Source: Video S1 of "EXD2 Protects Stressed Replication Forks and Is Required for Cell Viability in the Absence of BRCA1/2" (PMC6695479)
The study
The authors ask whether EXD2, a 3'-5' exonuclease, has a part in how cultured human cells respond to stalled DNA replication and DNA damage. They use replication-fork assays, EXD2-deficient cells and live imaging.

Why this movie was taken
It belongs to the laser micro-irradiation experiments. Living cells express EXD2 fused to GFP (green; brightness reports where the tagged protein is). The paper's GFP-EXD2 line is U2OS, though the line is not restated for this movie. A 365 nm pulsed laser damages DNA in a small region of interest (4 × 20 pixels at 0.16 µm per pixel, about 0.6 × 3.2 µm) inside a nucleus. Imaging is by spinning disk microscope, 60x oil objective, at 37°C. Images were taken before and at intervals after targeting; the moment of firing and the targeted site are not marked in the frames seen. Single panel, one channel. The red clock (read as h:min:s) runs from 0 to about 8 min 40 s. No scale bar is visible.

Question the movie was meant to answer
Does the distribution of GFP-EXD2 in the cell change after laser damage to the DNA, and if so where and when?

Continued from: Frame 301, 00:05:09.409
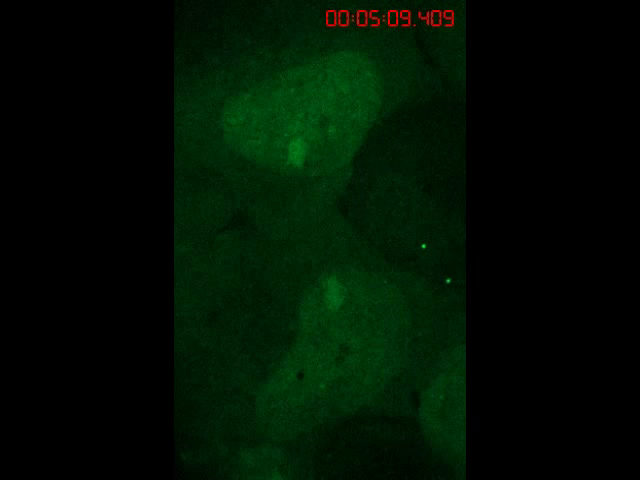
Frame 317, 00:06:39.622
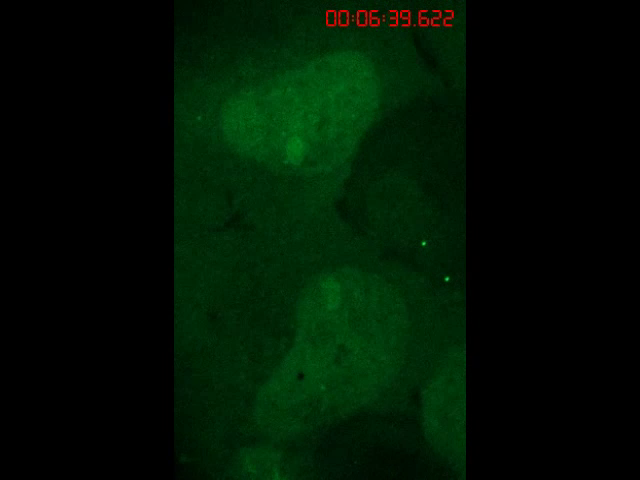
Both damaged nuclei keep losing GFP-EXD2 from their lesions slowly, about 6.5 min after the probable laser pulse. Over three new time points, 30 s apart, each stripe keeps its place but its contrast with the nucleoplasm falls, by over a third in the lower nucleus, where it is now faint, and by about a fifth in the upper. The upper stripe also looks shorter and rounder at the end. The nucleoplasm does not dim, and fewer exposures per minute make bleaching a weaker explanation still. Release exceeds arrival as lesions are repaired or early binding factors, such as poly(ADP-ribose), turn over.

The loss is incomplete, and the final step may be exaggerated: EXD2-poor patches fade in the last time point while the dim neighbouring nucleus becomes clearer, so focus has probably shifted. The small spur at the upper stripe's lower end recurs at all three times, at the site of the speck visible before damage. It therefore is probably not an irregularity of the damaged chromatin.

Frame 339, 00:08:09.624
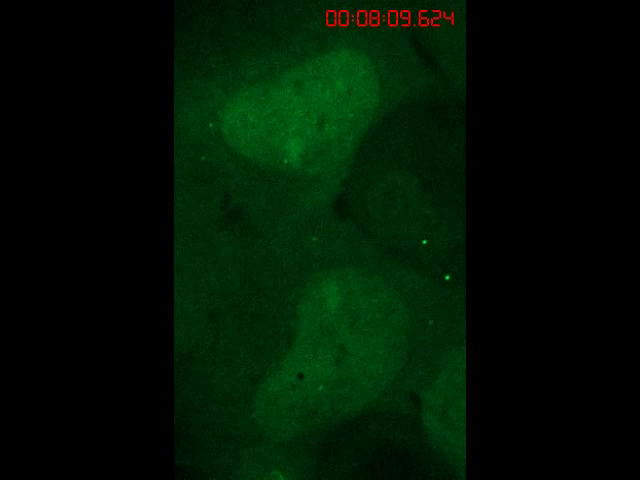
Both damaged nuclei have released most of their captured GFP-EXD2 by about 8 min after the probable laser pulse, and only a weak enrichment remains. Over three new time points, the upper stripe fades further into a dim patch with indistinct edges, while its nucleoplasm brightens slightly, a little more than the cytoplasm or the third nucleus. That favours net release, with protein returning to the mobile pool, over bleaching, although part of the brightening is shared across the field. The EXD2-poor patches in this nucleus end sharper, so blur alone is a poor explanation, although the focal depth has probably changed. The lower stripe changes little, persisting as a faint, narrower streak.

Capture took seconds but loss takes minutes, as expected if binding sites disappear through repair or turnover of early factors; this movie cannot say which. The speck beside the upper stripe stands out as the stripe fades. It was present before damage and has moved with the nucleus, so it is neither damaged chromatin nor a focus made by the response.

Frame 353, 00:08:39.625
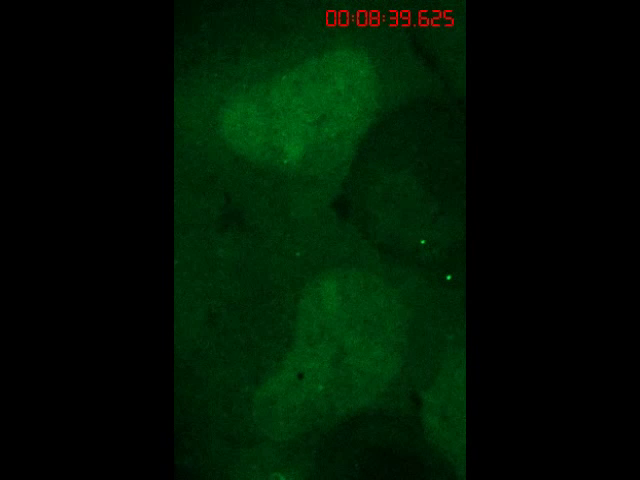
Both damaged nuclei still hold a weak enrichment of GFP-EXD2 about 8.5 min after the probable laser pulse, with no clear further loss in this single new time point. The upper nucleus keeps a dim patch against a similarly bright nucleoplasm, and the lower one keeps its faint streak. Roughly 30% of the plateau contrast is left in each, so some binding sites remain occupied and release is incomplete.

The upper nucleus's border and EXD2-poor patches blur or change shape, and the dim neighbouring nucleus fades, so a focus shift limits any finer comparison. The speck beside the upper patch stays put while two cytoplasmic specks near that nucleus disappear. It was there before damage, so it is unrelated to the response. Its identity is open; in other U2OS cells GFP-EXD2 marks some telomere-associated PML bodies (PMC10140042), which is one possibility.

Overall, the movie shows EXD2 captured at damaged DNA within seconds, held for minutes, then mostly lost from it. That probably reflects turnover of lesions or early factors, but neither nuclease activity nor completed repair is visible here.

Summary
EXD2, a 3'-5' exonuclease, behaves here as a mostly mobile nuclear protein that damaged chromatin captures and later releases. At time zero, GFP-EXD2 was diffuse in two whole nuclei and a third at the field's edge. The laser probably fired between about 1 and 8 s, when GFP dimmed locally, most likely by bleaching; free protein refilled those areas by about 38 s. By 13.5 s a stripe of EXD2 had formed in each of the two whole nuclei. Enrichment doubled between 18.5 and 38.5 s, then rose ever more slowly, mainly by widening, until about 1 min 30 s. It held nearly steady until about 2 min 40 s in the upper nucleus and 3 min in the lower.

Slow loss then began. Contrast with the nucleoplasm halved by about 5 min 9 s in both nuclei, and roughly 30% of the plateau remained at 8:39. The nucleoplasm, the cytoplasm and two bright puncta did not dim, so bleaching does not explain the loss. Binding sites probably disappeared through repair or turnover of early factors. The movie shows neither nuclease activity nor completed repair.

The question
Yes: GFP-EXD2 redistributes to narrow sites within two nuclei, within seconds of the probable laser pulse, and mostly leaves over the following minutes. Frame 0:00 is the baseline, 13.5 and 18.5 s show recruitment, 1:39 and 2:39 the plateau, and 4:39 and 8:39 the loss. The third nucleus shows no stripe in its visible part, so the change is local.

The movie answers whether and where clearly, but when only to within a few seconds at the start, because firing is unmarked. Without a GFP-only control or a damage marker, it cannot show that EXD2 itself recognises lesions, or which lesion type. Untagged full-length EXD2 and a C-terminal GFP fusion were mainly mitochondrial in other U2OS work (PMC5876329, PMC9859823), so the nuclear pool seen here may partly reflect the construct. Two nuclei are also few.

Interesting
1. Capture takes seconds and loss takes minutes, resembling factors recruited through poly(ADP-ribose); PLK1, for example, reaches laser damage within seconds and disperses over about 10 min as the polymer is degraded (PMC8287952). EXD2 may bind early repair signals before extensive resection. The timing is fairly certain, the mechanism a guess. PARP and PARG inhibitors, with a poly(ADP-ribose) sensor imaged alongside, would test it.

2. The stripes widen by roughly half between 18.5 and 38.5 s and keep broadening slowly until about 2 min, reaching about twice their first width, while lengthening far less. Damaged chromatin may be expanding, which in other cells takes seconds to minutes (PMC12913851), or EXD2 may be filling weaker sites at the margins. The widening is convincing, its cause uncertain. Photoactivatable histone H2B in the same stripe would separate chromatin movement from EXD2 spreading.

3. Both nuclei follow similar time courses despite different GFP-EXD2 levels, and plenty stays in the nucleoplasm during the plateau. The brighter nucleus has the higher peak, as expected if binding follows concentration, but the total enrichment in the two stripes is more alike, as expected if sites are limiting. Two cells cannot decide between these. Varying laser dose and expression level across many cells would test it, and bleaching the stripe would show whether bound EXD2 exchanges.

